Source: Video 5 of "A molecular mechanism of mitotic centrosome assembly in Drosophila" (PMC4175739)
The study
Centrosomes are centrioles surrounded by pericentriolar material (PCM), which expands as cells enter mitosis. The authors use live imaging, photobleaching and mutants in flies to ask how the mitotic PCM is built, focusing on candidate proteins that include Cnn and DSpd-2.

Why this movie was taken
To follow microtubules around centrioles in living cells with or without these two proteins. Neuroblasts in dissected third-instar larval brains are filmed on a spinning disk confocal, going through mitosis. Red (pseudo-colour) is GFP-PACT, marking centrioles; green (pseudo-colour) is Jupiter-mCherry, marking microtubules. Four panels, each a different cell: A, wild type; B, cnn mutant; C, dspd-2 mutant; D, cnn;dspd-2 double mutant. Neighbouring cells are also visible. Frames are maximum intensity projections. Each panel has its own clock (apparently min:s), with zero at anaphase onset: A -22:00 to 7:00, B -26:00 to 3:00, C -19:00 to 2:00, D -25:00 to 4:00. No scale bar is given.

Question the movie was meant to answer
In each genotype, how are microtubules arranged relative to the centrioles as the cell goes through mitosis?

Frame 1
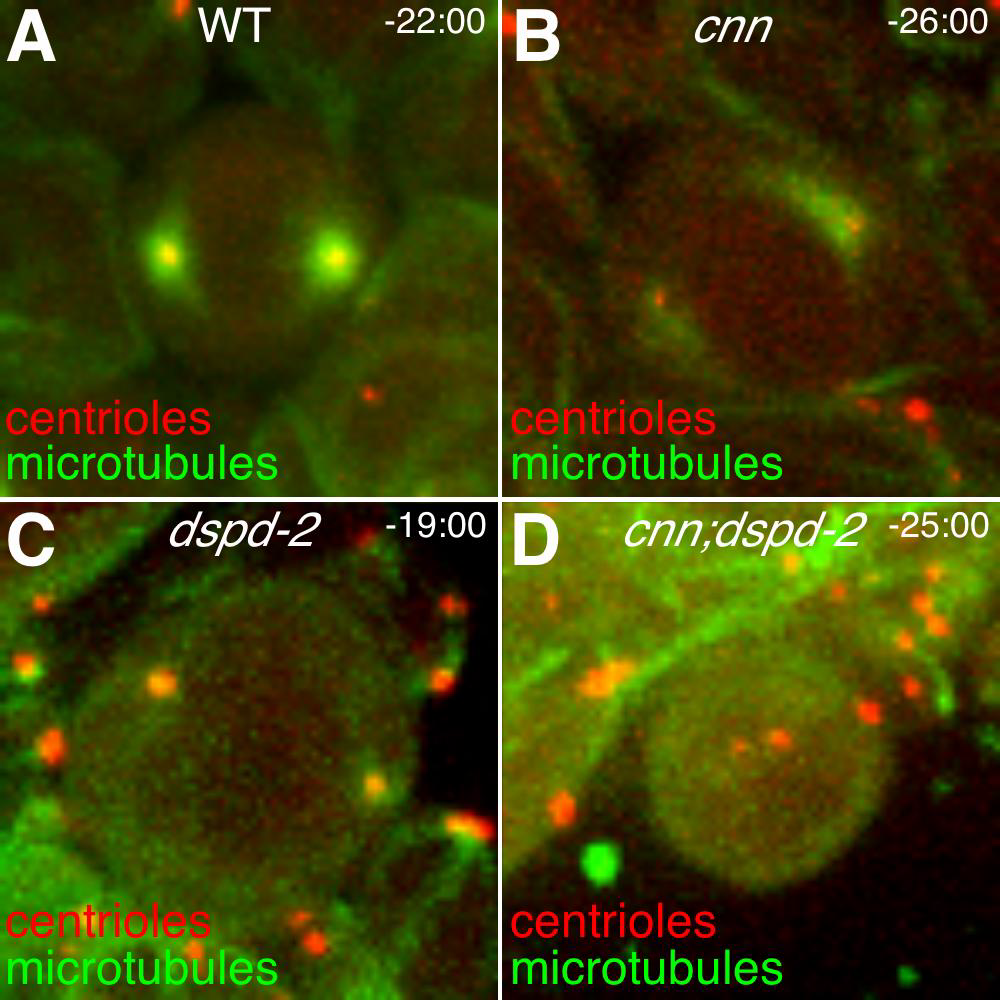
These neural stem cells are preparing to divide, and wild type already has two strong microtubule-organizing centres. A centrosome is a centriole pair wrapped in PCM, which recruits γ-tubulin complexes that nucleate microtubules; as mitosis approaches the PCM grows, and the asters it supports help build the spindle. From other work, DSpd-2 and Cnn are thought to form a scaffold around the mother centriole that holds this PCM. Removing either or both tests whether centrioles can still gather microtubules, marked here by Jupiter.

About 22 min before anaphase, the wild-type centrosomes sit on opposite sides of what is probably the still-intact nucleus, each centriole centred in a dense aster. In the cnn cell, microtubules still gather near both centrioles, but in weaker, lopsided patches with the centriole toward one edge, suggesting that material is made but poorly held. The dspd-2 centrioles are also well apart, yet carry only a small, tight Jupiter signal. In the double mutant, two centriole dots lie near the middle of the cell with no aster above the diffuse cytoplasmic signal; in projection they could be separated in depth. The clocks differ and each genotype is one cell, so mitotic stage may contribute to these differences.

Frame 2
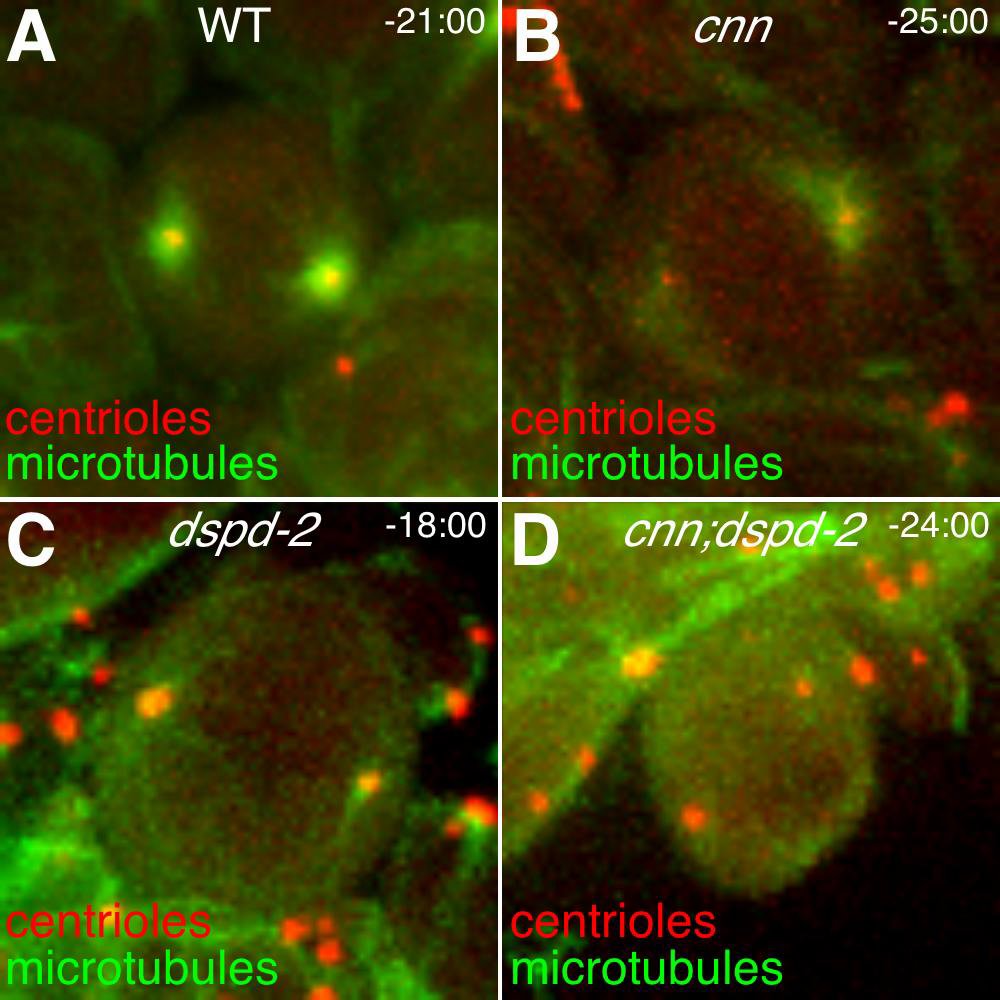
In the double mutant, the centrioles seem to be loosely held. A minute ago, two dots lay close together near the middle of the cell; now one lies near the lower edge and the other in the opposite half, and neither has gathered Jupiter above the cytoplasmic haze. Asters normally help position centrosomes by pushing and pulling against the cortex and nucleus, so centrioles without them probably drift. However, the cell has also changed shape and its surroundings have shifted, so it may simply have turned, bringing centrioles stacked in depth into side view. With a minute between images, I can't be sure which dot is which.

The other genotypes hold their pattern. Wild-type asters stay centred on their centrioles while the axis between them tilts slightly. In the cnn cell, the stronger patch now surrounds its centriole more evenly but keeps its tail, and the weaker one remains offset, so the lopsidedness varies over time. The dspd-2 centrioles still keep only small Jupiter foci.

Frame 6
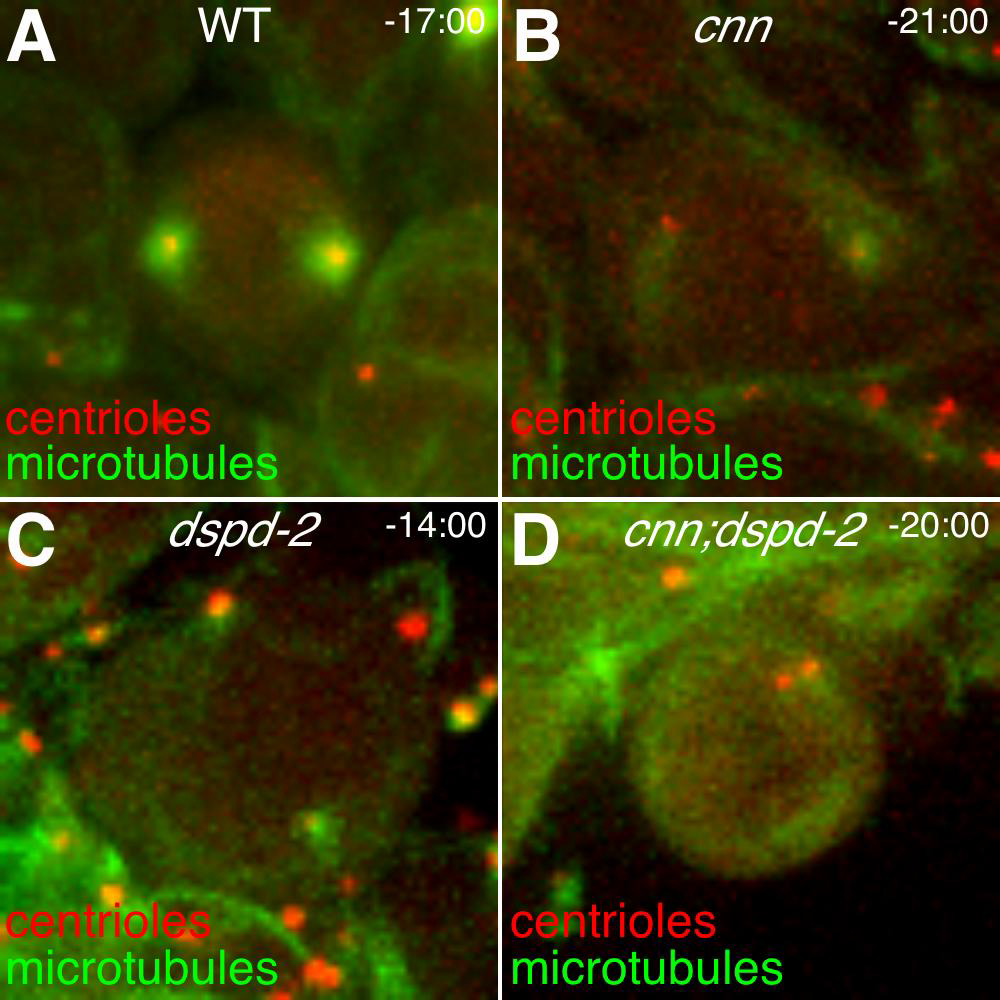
In the double mutant, one centriole seems to wander freely. It leaves the lower edge and, mostly within about two minutes, travels around to lie beside its partner, which barely shifts, and neither gathers a Jupiter aster. Unequal movement favours drifting over the cell simply turning, though depth is hidden in projection. The cell also becomes rounder, with a Jupiter-poor centre that is probably the nucleus.

In the dspd-2 cell, by contrast, the two centrioles stay on opposite sides as the axis between them swings by roughly 45°. Their small Jupiter foci may anchor them enough to move as a pair, or the whole cell may be rotating. The lower focus is now mostly Jupiter with little centriole signal.

The cnn cell shows the weakest coupling between centriole and microtubules: one centriole wanders back and forth and ends beyond its faint patch, while the stronger patch fades and shortens. Wild-type asters stay bright and centred despite a slight tilt.

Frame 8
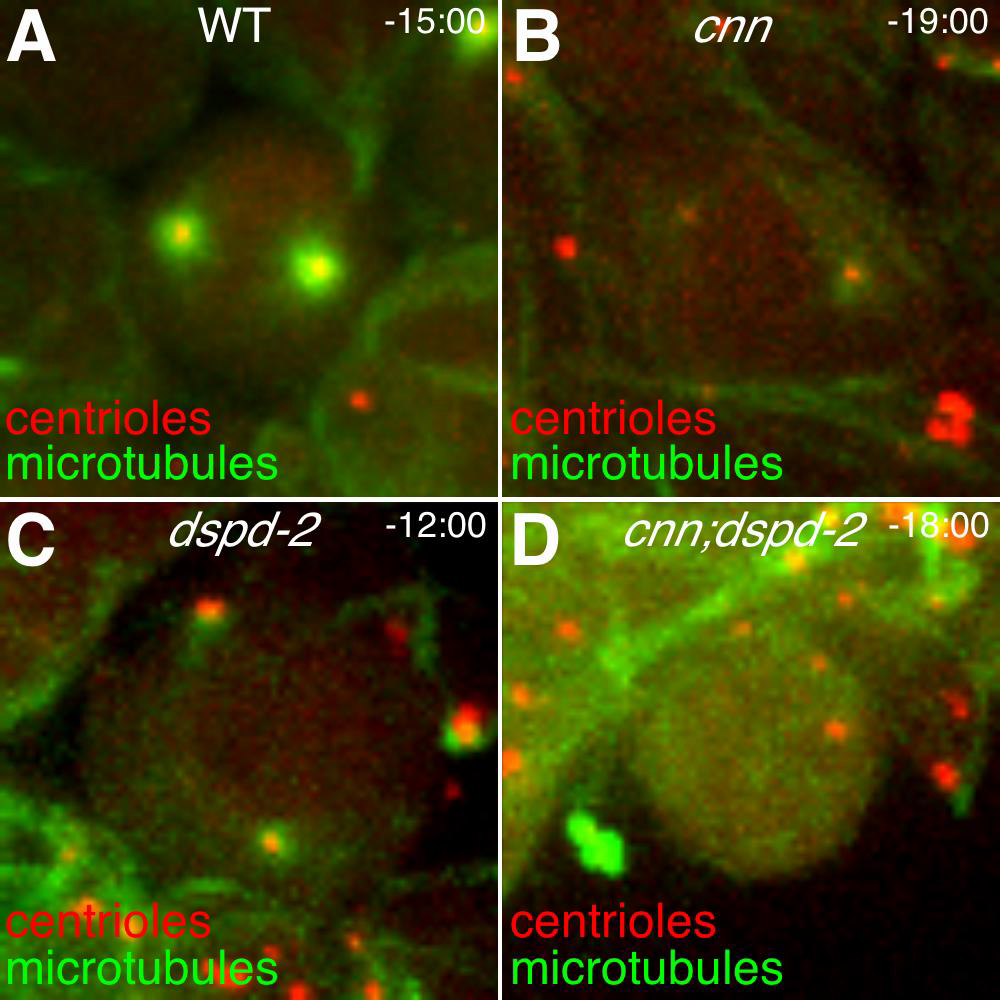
In the double mutant, the centrioles separate again with no aster visible on either: after lying side by side, they pull apart within the last minute to about a third of the cell's width. This back-and-forth fits drifting without microtubule anchorage. In the same minute, the Jupiter-poor centre disappears and the haze becomes uniform. That may mean the nuclear envelope has broken down and let cytoplasm into the nuclear space, but the neighbouring cells also change abruptly, so a shift in the imaged depth could explain both changes.

The cnn cell loses more of its organized microtubules. The patch beside the wandering centriole is barely detectable, and the other shrinks to a small focus with a faint tail. That focus now sits squarely on its centriole, so without Cnn a weak hold on microtubules close to the centriole can persist while the wider patch is lost.

In the dspd-2 cell, both centrioles keep small Jupiter foci on opposite sides. The lower centriole is distinct again, so its earlier dimness was probably a change in depth rather than loss. Wild-type asters stay compact and centred, but lie about 15% closer together, perhaps because their axis is tilting in depth.

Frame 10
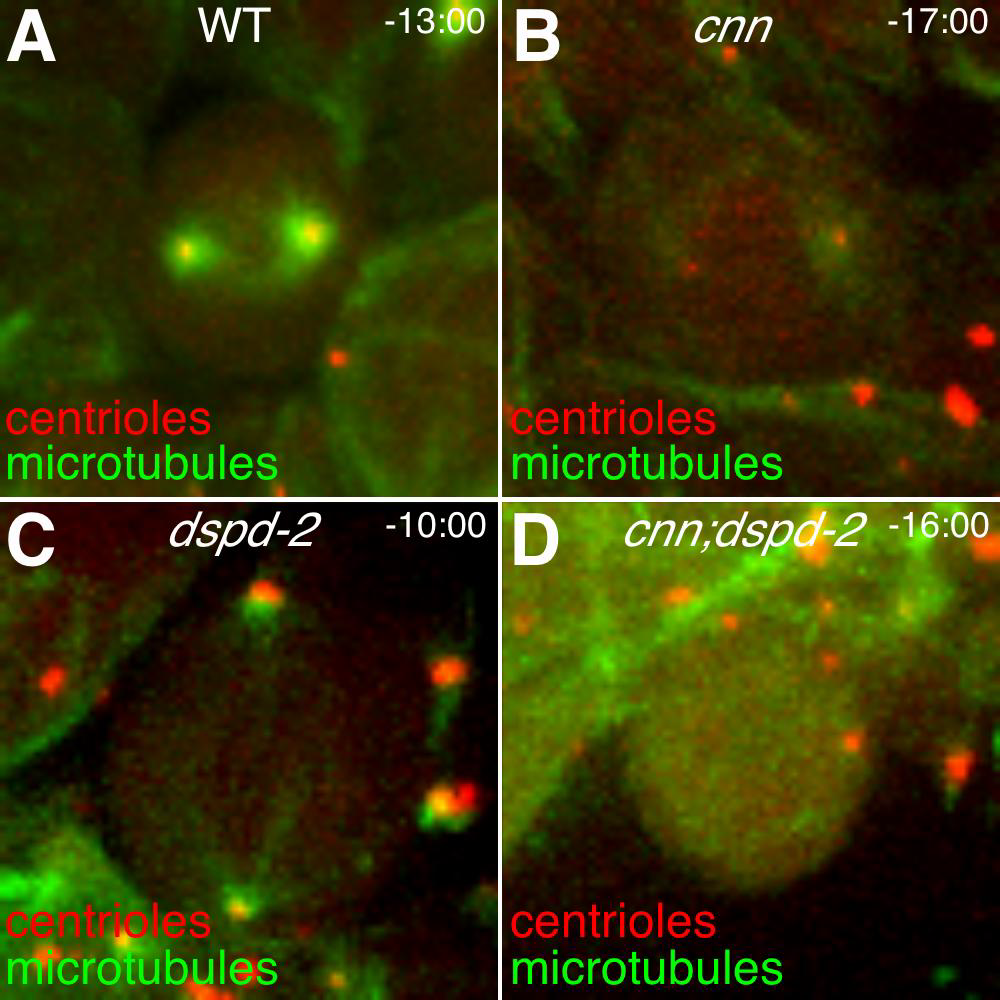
Two cells now begin building microtubules into the space between their poles, probably as their nuclear envelopes open and tubulin and spindle factors reach the chromosomes. In wild type this comes in the last minute: the compact, round asters send Jupiter-marked microtubules inward, joining as a faint, curved band, while staying centred on their centrioles.

The dspd-2 cell does the same from much weaker poles. A short inward fan appears first at one centriole, then thin fibres reach in from both. The poles move about 30% farther apart, perhaps pushed by the growing spindle, though tilt could contribute. Its weak foci are therefore enough to organize a bipolar array, probably with help from microtubules nucleated near chromatin.

The cnn cell keeps a Jupiter-poor centre, so its nucleus is probably still closed. One patch becomes broader and more diffuse, with its centriole near the edge; the other centriole shifts without visible microtubules.

In the double mutant the haze stays uniform, modestly favouring envelope breakdown, yet the aster-free centrioles organize no spindle fibres.

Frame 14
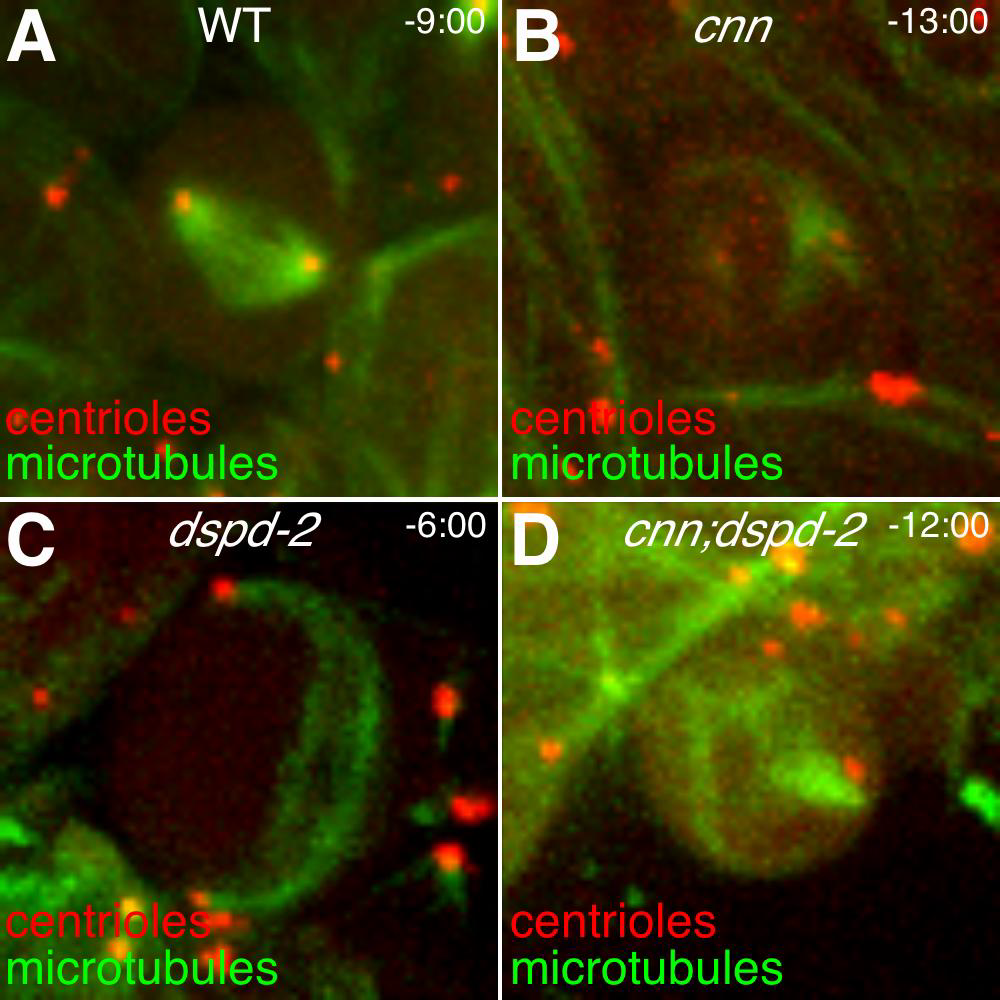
All four cells now build microtubule arrays inside, but the centrioles' role differs. The double mutant is most telling: its haze breaks into patches, then two separate bundles, and finally one brighter, tapered bundle plus a curved, looser network. The bundles appear away from any aster, and although the bright one narrows near a centriole, that centriole sits beside its tip. Microtubules are probably being nucleated near chromosomes, then amplified and bundled by motors, as in other acentrosomal spindles. Clear bundles come about five minutes after the centre filled with haze, so either the envelope opened then and nucleation without centrosomes is slow, or it opened only shortly before the bundles appeared.

Wild type fills in a compact, slightly bowed spindle with a centriole at each tip. The dspd-2 fibres also connect pole to pole, then gather into a long crescent along one side of the cell as the polar Jupiter foci fade, perhaps because widely separated, weak poles make long, bending bundles.

In the cnn cell, the stronger patch extends inward and around the probable nuclear edge, leaving its centriole off-centre; the other centriole still organizes little.

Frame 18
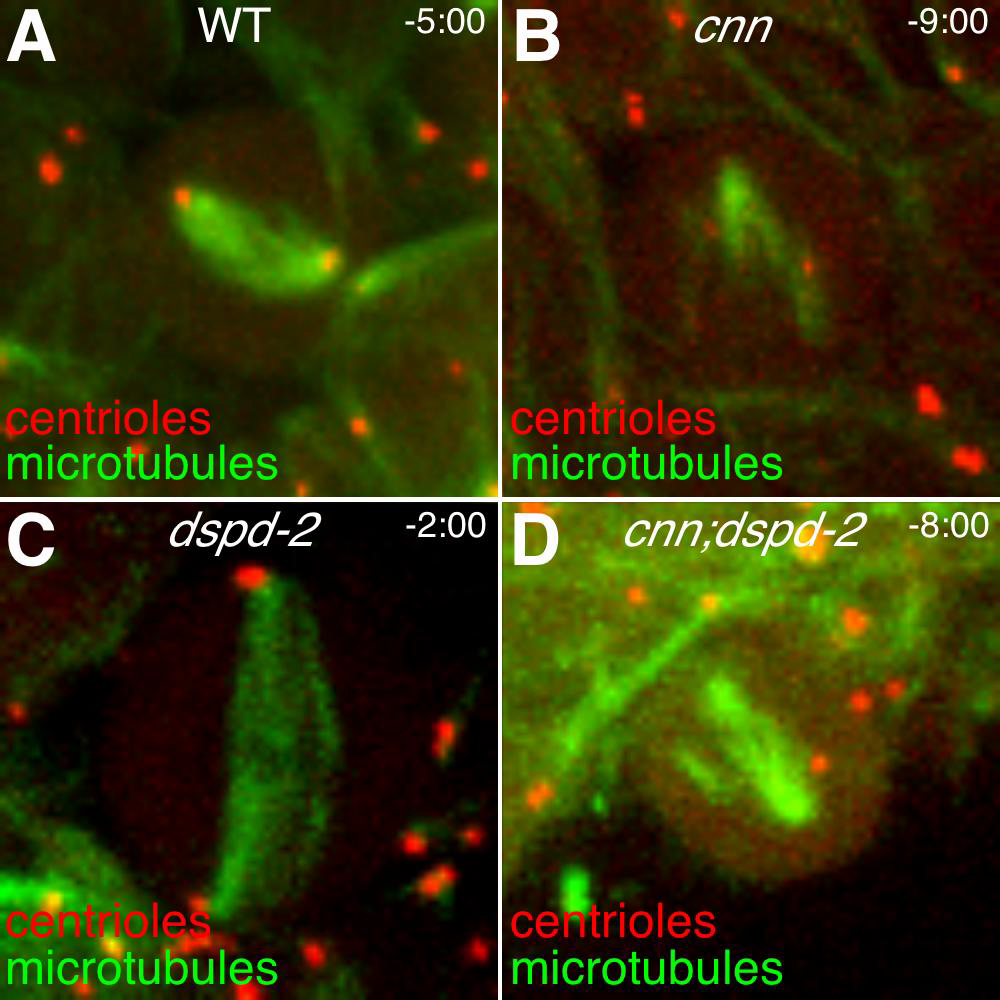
All four cells are now gathering microtubules into spindles, though only in wild type do both poles stay tightly on their centrioles. In the double mutant, the scattered bundles align and merge over about three minutes into one straight rod with a small side bundle. A centriole wanders from one tip to the rod's flank, so sorting by motors and crosslinkers, probably around chromosomes, builds this axis without centrosomes at its ends.

The cnn cell assembles a focused array away from its centrioles. Its patch becomes a splayed cone, then grows long arms from a bright, centriole-free apex, while the centrioles lie along its sides. Its clear nuclear area also disappears, so the envelope has probably opened.

The dspd-2 crescent thickens, then straightens toward the cell's middle within the last two minutes, so its bend was temporary. Its poles remain near the centrioles, probably as crosslinking and balanced forces take hold. The wild-type spindle narrows and lengthens by about 10%, still slightly bowed.

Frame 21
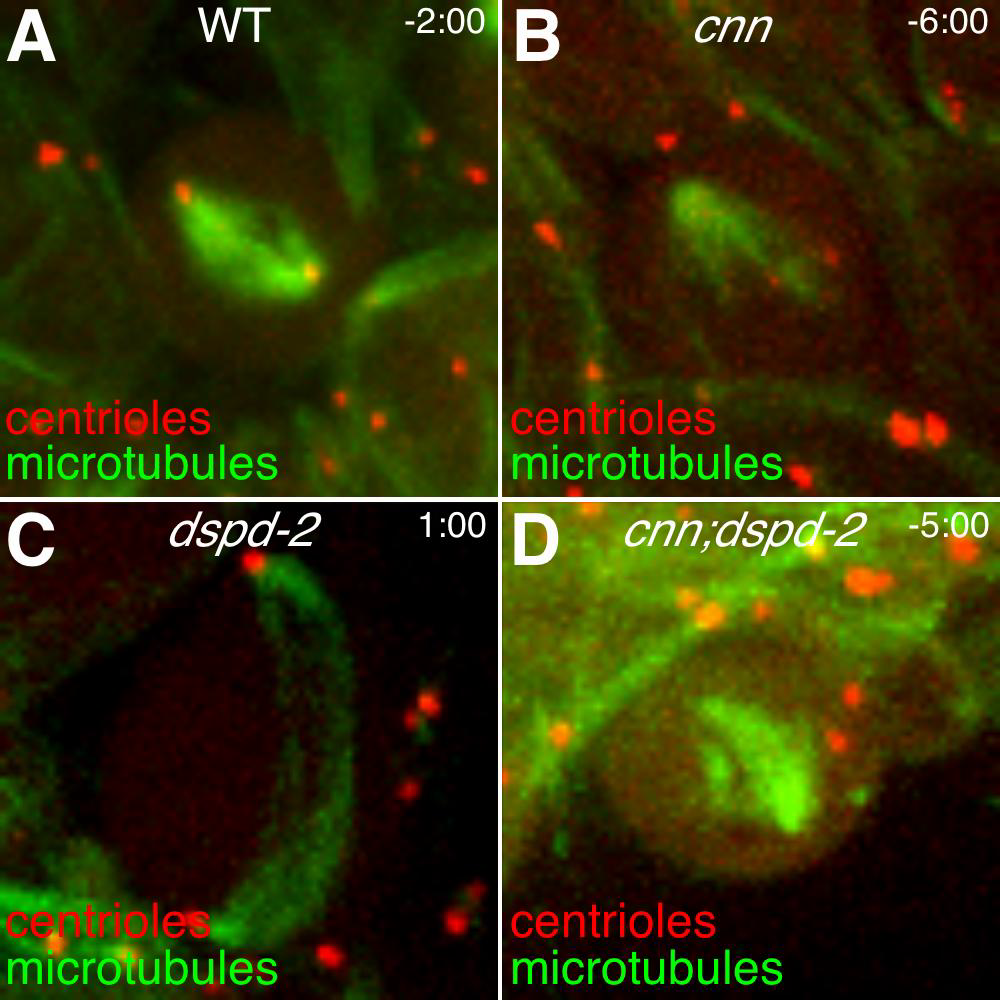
The dspd-2 cell enters anaphase on its own clock, and its spindle buckles as it begins to elongate. At onset the straight array starts bowing; a minute later it is a strong crescent against one side of the cell, with Jupiter much weaker midway than toward the poles. The poles remain near their centrioles and move roughly 10% apart, so sliding microtubules are probably pushing against poles pressed close to the cortex. The straightness just before onset was therefore temporary, not a lasting balance of forces.

The cnn cell gathers its splayed arms into one tilted, lopsided spindle. Its broad, bright apex lacks a centriole, while both centrioles now lie near the fainter end, so motors probably focus that pole without centriole guidance.

In the double mutant, the side bundle joins the rod, making a fan that converges on one bright pole; the flanking centriole moves toward the cell edge. The wild-type spindle broadens, shortens slightly and keeps its centrioles at both tips, consistent with metaphase.

